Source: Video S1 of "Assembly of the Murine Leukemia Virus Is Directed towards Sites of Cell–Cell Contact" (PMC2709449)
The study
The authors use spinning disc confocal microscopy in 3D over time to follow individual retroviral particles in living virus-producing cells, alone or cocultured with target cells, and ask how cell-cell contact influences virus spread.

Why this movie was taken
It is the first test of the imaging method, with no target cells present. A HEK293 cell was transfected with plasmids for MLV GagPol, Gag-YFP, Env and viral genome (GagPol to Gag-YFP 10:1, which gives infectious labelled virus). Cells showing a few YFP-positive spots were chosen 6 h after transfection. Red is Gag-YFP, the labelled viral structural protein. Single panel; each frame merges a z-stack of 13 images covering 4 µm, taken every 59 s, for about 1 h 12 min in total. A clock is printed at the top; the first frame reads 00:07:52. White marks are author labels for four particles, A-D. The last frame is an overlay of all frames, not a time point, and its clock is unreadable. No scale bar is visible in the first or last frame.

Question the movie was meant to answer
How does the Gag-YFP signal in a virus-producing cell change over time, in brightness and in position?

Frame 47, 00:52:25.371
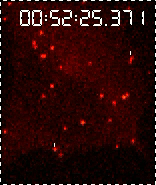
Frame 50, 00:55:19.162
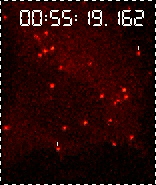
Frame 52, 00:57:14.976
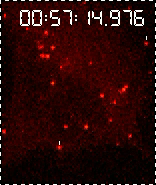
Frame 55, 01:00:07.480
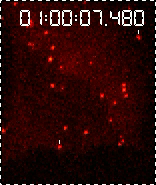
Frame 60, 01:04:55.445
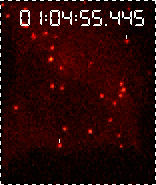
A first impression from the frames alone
Two particles coalesce into one unusually bright, stationary punctum that lasts to the end. In the frames, a close pair separates (frames 47-50), touches side by side (frames 51-52) and becomes a single compact punctum by frame 53. By frame 55 that spot is among the brightest in the movie, and it stays nearly fixed through frame 68. One member is probably the particle that appeared to assemble nearby around frames 32-36. A chance overlap should separate again, as other pairs here do, so co-confinement for more than ten minutes suggests a shared pit, tether or compartment. The spot is not clearly brighter at frame 53, so simple addition is unproven. Loss of one particle and later gain by the other (more Gag or better focus) remains possible.

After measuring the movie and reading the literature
Two virus spots separate, then become one
On one cell making mouse leukaemia virus, a virus spot brightened and opened into two equally bright spots, which about five minutes later became one spot that stayed for the last sixteen frames at roughly one and a half times the brightness of either, but the movie cannot show whether both particles are still in it.

When a retrovirus buds, its Gag signal brightens over minutes and then vanishes or drifts on the cell surface. The first reader saw two such particles in an MLV-producing cell join into one bright, lasting spot. The images support one such event. They do not settle whether both particles remain, because the test that would decide it, depth and summed signal in the raw stacks, cannot be run here.

The event starts earlier than reported. A spot appears at about frames 31-35, brightens from about 3300 to 4700 units over frames 42-46, widens at frame 47 and is two similar spots at frame 48. Whether the second particle grew there or slid in unseen is unknown at one frame per minute. The two part by up to 8 pixels, lie side by side at frame 52, and from frame 53 to the end there is one spot. It moves less than before but wanders over about 6 pixels. It matches one particle at frame 53, then holds at about 1.3-1.6 times one and 0.67-0.76 of the pair sum, while references do not rise. Against the bright spot before opening, the gain is only 1.1-1.26 times.

Brightness counts particles poorly here. Slices are merged and red clips in bright cores. In Video S3, 77 short contacts that reopened averaged only 1.19 times one member at the median, hardly different from one. So incomplete addition does not exclude two, and a partial gain does not prove two.

The repeats are weak. In S3, 23 of 134 contacts gave a single spot for 10 frames or more, and only 2 of the 23 brightened by 1.3 times. One of those opened and closed three times, then looked like one small spot again by about frame 138. S10 gave 0 of 11. A second pair in the main movie ended without clear brightening.

I lean towards two particles held close together (0.5). The main rival is that one left and the other gained signal (0.38). Visible losses, 23 in 910 spot-frames, make a loss in that exact frame uncommon, not excluded. Pit, tether and compartment are untested.

The paper does not report the event; Figure 2 marks other particles. The nearest paper I opened saw multiple HIV-1 particles from one site once in several hundred events, and a review treats merging and splitting as a tracking problem. What is left as new is a single, unresolved MLV example.

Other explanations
1. One particle left at frames 52-53 (release or a jump) and the other then brightened through more Gag or better depth; about 0.38. FOR: the value at frame 53; the non-brightening pair; 21 of 23 long S3 closures without gain, as loss or departure of a member would give; the paper reports 25 of 35 particles disappearing; a spot at (36,49) in frame 53 could be a departed member, since identities at one frame per minute are not secure there. AGAINST: visible losses are 23 in 910 spot-frames, 2.5% per spot per frame including edge exits and flicker, so about 5% for either member in that frame (inference), and it also needs a 1.3-1.6 times gain afterwards.
2. Chance overlap at different depths; about 0.08. FOR: no depth. AGAINST: one compact spot for 16 frames while it wanders about 6 px.
3. Focus, gain or codec artefact; about 0.04. AGAINST: reference spots do not brighten with it. A focus change local to this spot is not excluded and belongs to rival 1.

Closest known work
PMC2766258 (opened), nearest: HIV-1 Gag assembly by TIRF; multiple particles from one site in one instance among several hundred events. Same: two particles may come from one spot, as frames 42-48 could show. Different: HIV-1, and no re-joining in the passages read. Left as new: one MLV example of a spot that opens into two and returns to one.
PMC3386619 (opened): review; signals from two particles can merge or split, a tracking problem. Same: the phenomenon. Different: no lasting pairs described in the passages read.
PMC6123448 (opened): HTLV-1 and HIV-1 puncta diffuse slowly; new puncta had to be well isolated, so pairs were excluded.
PMC3240612, PMC2887479, PMC3715405 (found, not opened): tetherin holds virions at the surface; untested here.
PMC1434767 (found, not opened): intracellular MLV assembly.

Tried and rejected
Simple addition: the late spot reaches 0.67-0.76 of the pair sum; fails as a strict test, but S3 overlaps add even less. Using S3 as proof of frequent lasting pairs: rejected, 21 of 23 long closures show no gain of 1.3 times. S10 as repeat: 0 of 11. Shape: the late spot is often wider than the references, but clipping also widens bright spots. The second main-movie pair as a repeat: rejected, about 3400-4300 before and 3800-5000 after, and it vanishes whole after frame 63. Automatic contacts in the main movie (16) contain false ones in crowded areas; used only to find pairs. Only two S3 events were checked by eye; no single-particle fluctuation control was measured in S3. S8 was not analysed. No tool calls remained for further tests.

